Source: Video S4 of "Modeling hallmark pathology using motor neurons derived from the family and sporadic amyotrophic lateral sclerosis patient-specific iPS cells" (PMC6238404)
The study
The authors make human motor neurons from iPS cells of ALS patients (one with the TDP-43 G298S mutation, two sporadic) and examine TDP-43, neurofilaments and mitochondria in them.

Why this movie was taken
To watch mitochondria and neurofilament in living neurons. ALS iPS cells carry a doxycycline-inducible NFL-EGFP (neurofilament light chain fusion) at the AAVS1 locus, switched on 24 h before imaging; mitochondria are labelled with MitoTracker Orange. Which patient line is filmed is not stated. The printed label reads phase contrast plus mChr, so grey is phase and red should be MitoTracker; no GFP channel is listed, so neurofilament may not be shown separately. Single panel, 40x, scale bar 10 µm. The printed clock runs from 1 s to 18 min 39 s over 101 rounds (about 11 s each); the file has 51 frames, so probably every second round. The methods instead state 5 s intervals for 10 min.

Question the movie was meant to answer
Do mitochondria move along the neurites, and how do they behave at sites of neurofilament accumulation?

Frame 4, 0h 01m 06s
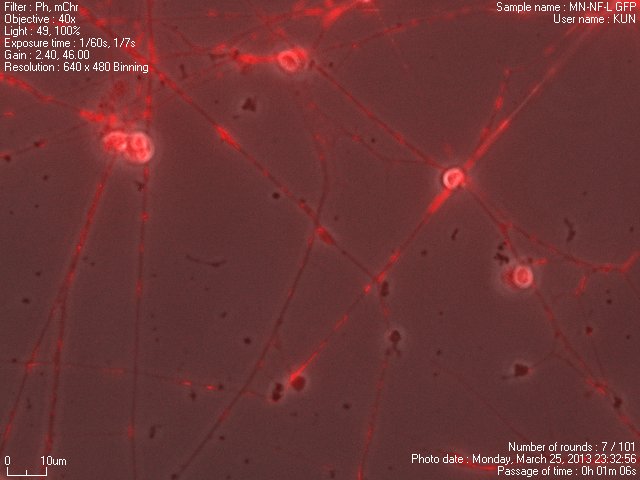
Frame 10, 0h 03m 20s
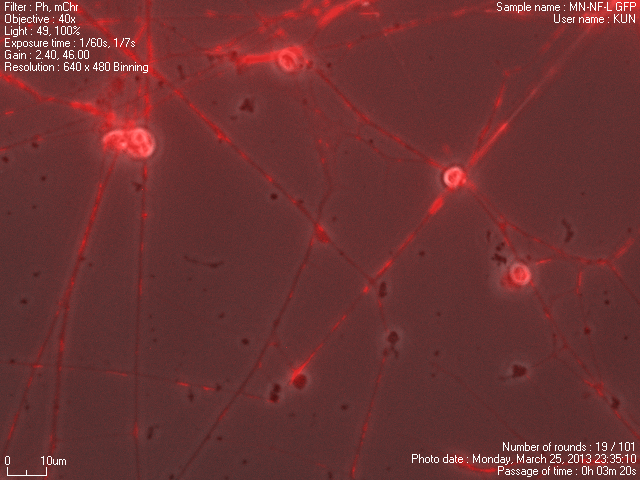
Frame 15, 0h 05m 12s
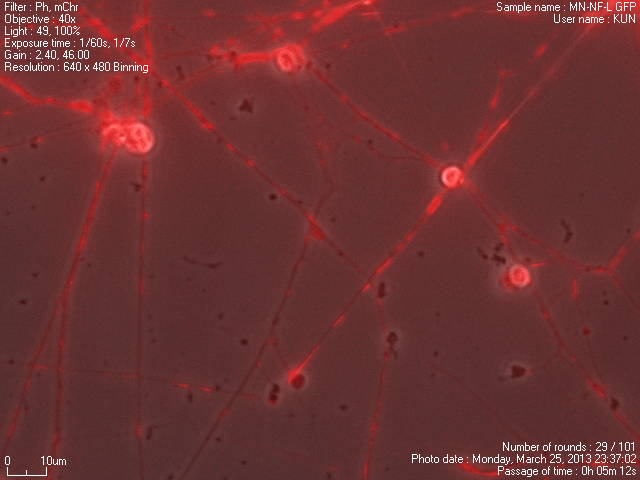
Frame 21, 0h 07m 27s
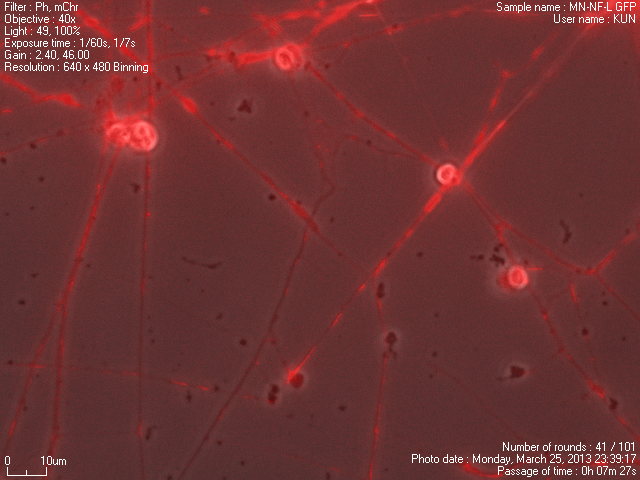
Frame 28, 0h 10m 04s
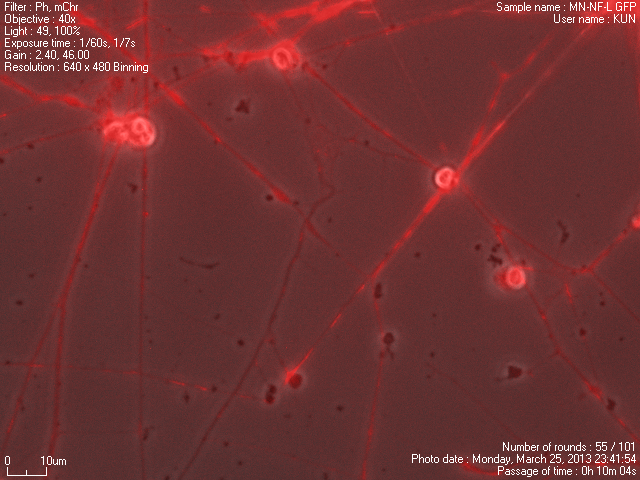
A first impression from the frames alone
Delayed stretch and recoil: the near end moves minutes before the far end, then the segment regains its starting length. Frames and note measurements: the spindle moves first, the segment lengthens from about 34 to about 40 µm by 5:12, the bulb then yields, and the segment returns to about 34 µm by 12:41. Inference: the neurite acts as a reversible elastic or viscoelastic element in series with an anchorage that gives way at a threshold. The spindle thins during the stretch and becomes short and broad on release (about frames 18-22), so a varicosity could report local strain. This offers a force-history reading of an ordinary swelling.

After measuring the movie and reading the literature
Shrinking nerve fibre snags, stretches, then slips free
One human motor-neuron fibre filmed while pulling back stretched by about one sixth while its swollen tip was held up beside another fibre, then shortened as the tip slipped past, but its two parts did not return to their original lengths and the swelling further up did not track the stretch.

This is one neurite and one event. There is no repeat, control line or force measurement, so the cause and mechanism are untested. The three other movies are the separate channels of the same field.

The neurite ends in a swollen tip that the paper marks as a neurofilament inclusion. The NFL-GFP channel shows an upstream spindle, a middle varicosity and this bulb. I removed stage drift using debris and tracked all three.

The core observation holds. The spindle moves first while the bulb, after a small early shift, stays nearly still for minutes. Their separation rises from about 35 to 40.4 µm, some 16%, by 5-7 minutes, then returns to about 34.5 µm by 11-13 minutes. Debris-subtracted phase images agree.

Two parts fail. First, full elastic recovery is not shown: the proximal part ends 7-8% shorter than it began and the distal part about 20% longer, in GFP and phase alike. The total returns because these changes offset. The middle varicosity might slide, so this too is cautious. Second, the spindle is not a strain gauge. GFP width does fall with length, but GFP length goes the wrong way, phase is nearly flat and red shows nothing.

A hold that weakens is likely. The bulb sits against a crossing neurite, then elongates as it passes at frames 18-22. The crossing is dragged about 1.7-2.6 µm soma-ward then and partly recoils, while debris does not move. At equal segment length the bulb is stationary during loading but moving during unloading, and a drag switch near frame 15 fits far better than constant drag.

Some measurements cut against this. A true force threshold fits no better than constant drag. A gradually shortening rest length fits fairly well. The crossing did not bend soma-ward during the early hold, and the distal junction shifted too, so the thin distal thread shares or even leads the load. I therefore put the crossing as main anchor at only 0.45.

The source reports inclusion and mitochondrial movement at 0.204 µm/s; whole-neurite withdrawal probably contributes. Figure and movie scale bars disagree about 3.5-fold. Three-second GFP exposures may have provoked the retraction (compare).

Retraction arrested by adhesion and released in bursts is already measured and modelled, and delayed distal retraction with stretch has been seen. What remains is one modest new instance at a neurite crossing.

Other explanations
1. Stage drift or focus. Rejected: debris steady to about 0.2 px against a 22 px length change.

2. Uniform viscous lag without release. Disfavoured: bulb speed is not a function of segment length; rms 1.50 vs 0.45 µm. 5-10%.

3. Contraction reaching the distal part late, with no release. Drag plus linearly shrinking rest length fits fairly well (rms 0.71, BIC -10), and the proximal part ends short. Against it alone: the crossing is displaced as the bulb passes. Probably contributes; 20% as the main cause.

4. Varicosities moving as cargo, no stretch. Against: the bulb is the neurite's end in phase too, leaving only a thread, and all three swellings move together. The middle varicosity could still slide, which would undo the subsegment conclusion. About 10%.

5. Anchor is the distal thread rather than the crossing. For: distal junction shift and lack of early crossing deflection. Against: larger crossing deflection and bulb deformation at passage. About 35%; both may act.

6. Light damage as the reason for withdrawal. GFP exposures 3 s at 50% light, GFP region mean 22 to 6.5 by frame 4. No unlit control: untested. It would explain the retraction, not the stretch.

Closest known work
Nearest: PMC7815929 (opened). Cut axons retract, are temporarily arrested by NCAM adhesion patches and then burst; modelled as a Kelvin-Voigt axon with bonds that rupture beyond a critical slip. Same: arrest, release, viscoelastic axon. Differs: axons cut by AFM, axon-substrate patches, cut end tracked. Left as new here: a spontaneous or light-provoked withdrawal in 1 human neurite, held near a neurite-neurite crossing, with internal markers showing unequal recovery.

PMC5478281 (opened, passages): explant pull-back moves the proximal axon with no immediate retraction of the rest and two tracers separate by 3 µm; entangled zippers can stay put. Very near to lag and stretch; no terminal bulb released.

PMC2975647 (opened, passages): spring-dashpot axon with substrate friction, calibrated towing.

PMC8785443 (opened, passages): about 50% uniaxial strain needed to induce varicosities rapidly; different assay, but 16% strain need not reshape a swelling.

PMC6890775 (opened, passages): 473 nm light causes neurite retraction in 10 min, attributed to myosin; far higher focused intensity.

PMC5660205 (abstract only): axon diameter falls with axial tension, which would favour the first reader's thinning idea. PMC6702139, cited as the origin of the retraction model, could not be opened.

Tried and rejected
First phase tracker after about frame 20 (locked onto debris); replaced by debris-subtracted phase seeded by GFP windows, which agreed. Strain from spindle shape in three channels: no consistent relation. Bulb shape against segment length over frames 5-35: none (rho -0.19, p 0.30); it elongates at the crossing, not with stretch. Coulomb threshold with fixed drag: no gain. Second GFP swelling as replicate: no marker, unstable track at frames 20-25. Velocity cross-correlation: broad peak at 1-3 frames (0.72-0.74), no single delay. Crossing bend judged by eye seemed not to recoil; measured, it recoils partly. The simple position readout at w 10 in a check stuck at one value (56.2) and was discarded. One distal-junction trace is noisy (0.52 µm) and was not used for the 1.5 µm figure. Not possible here: calibrated towing.

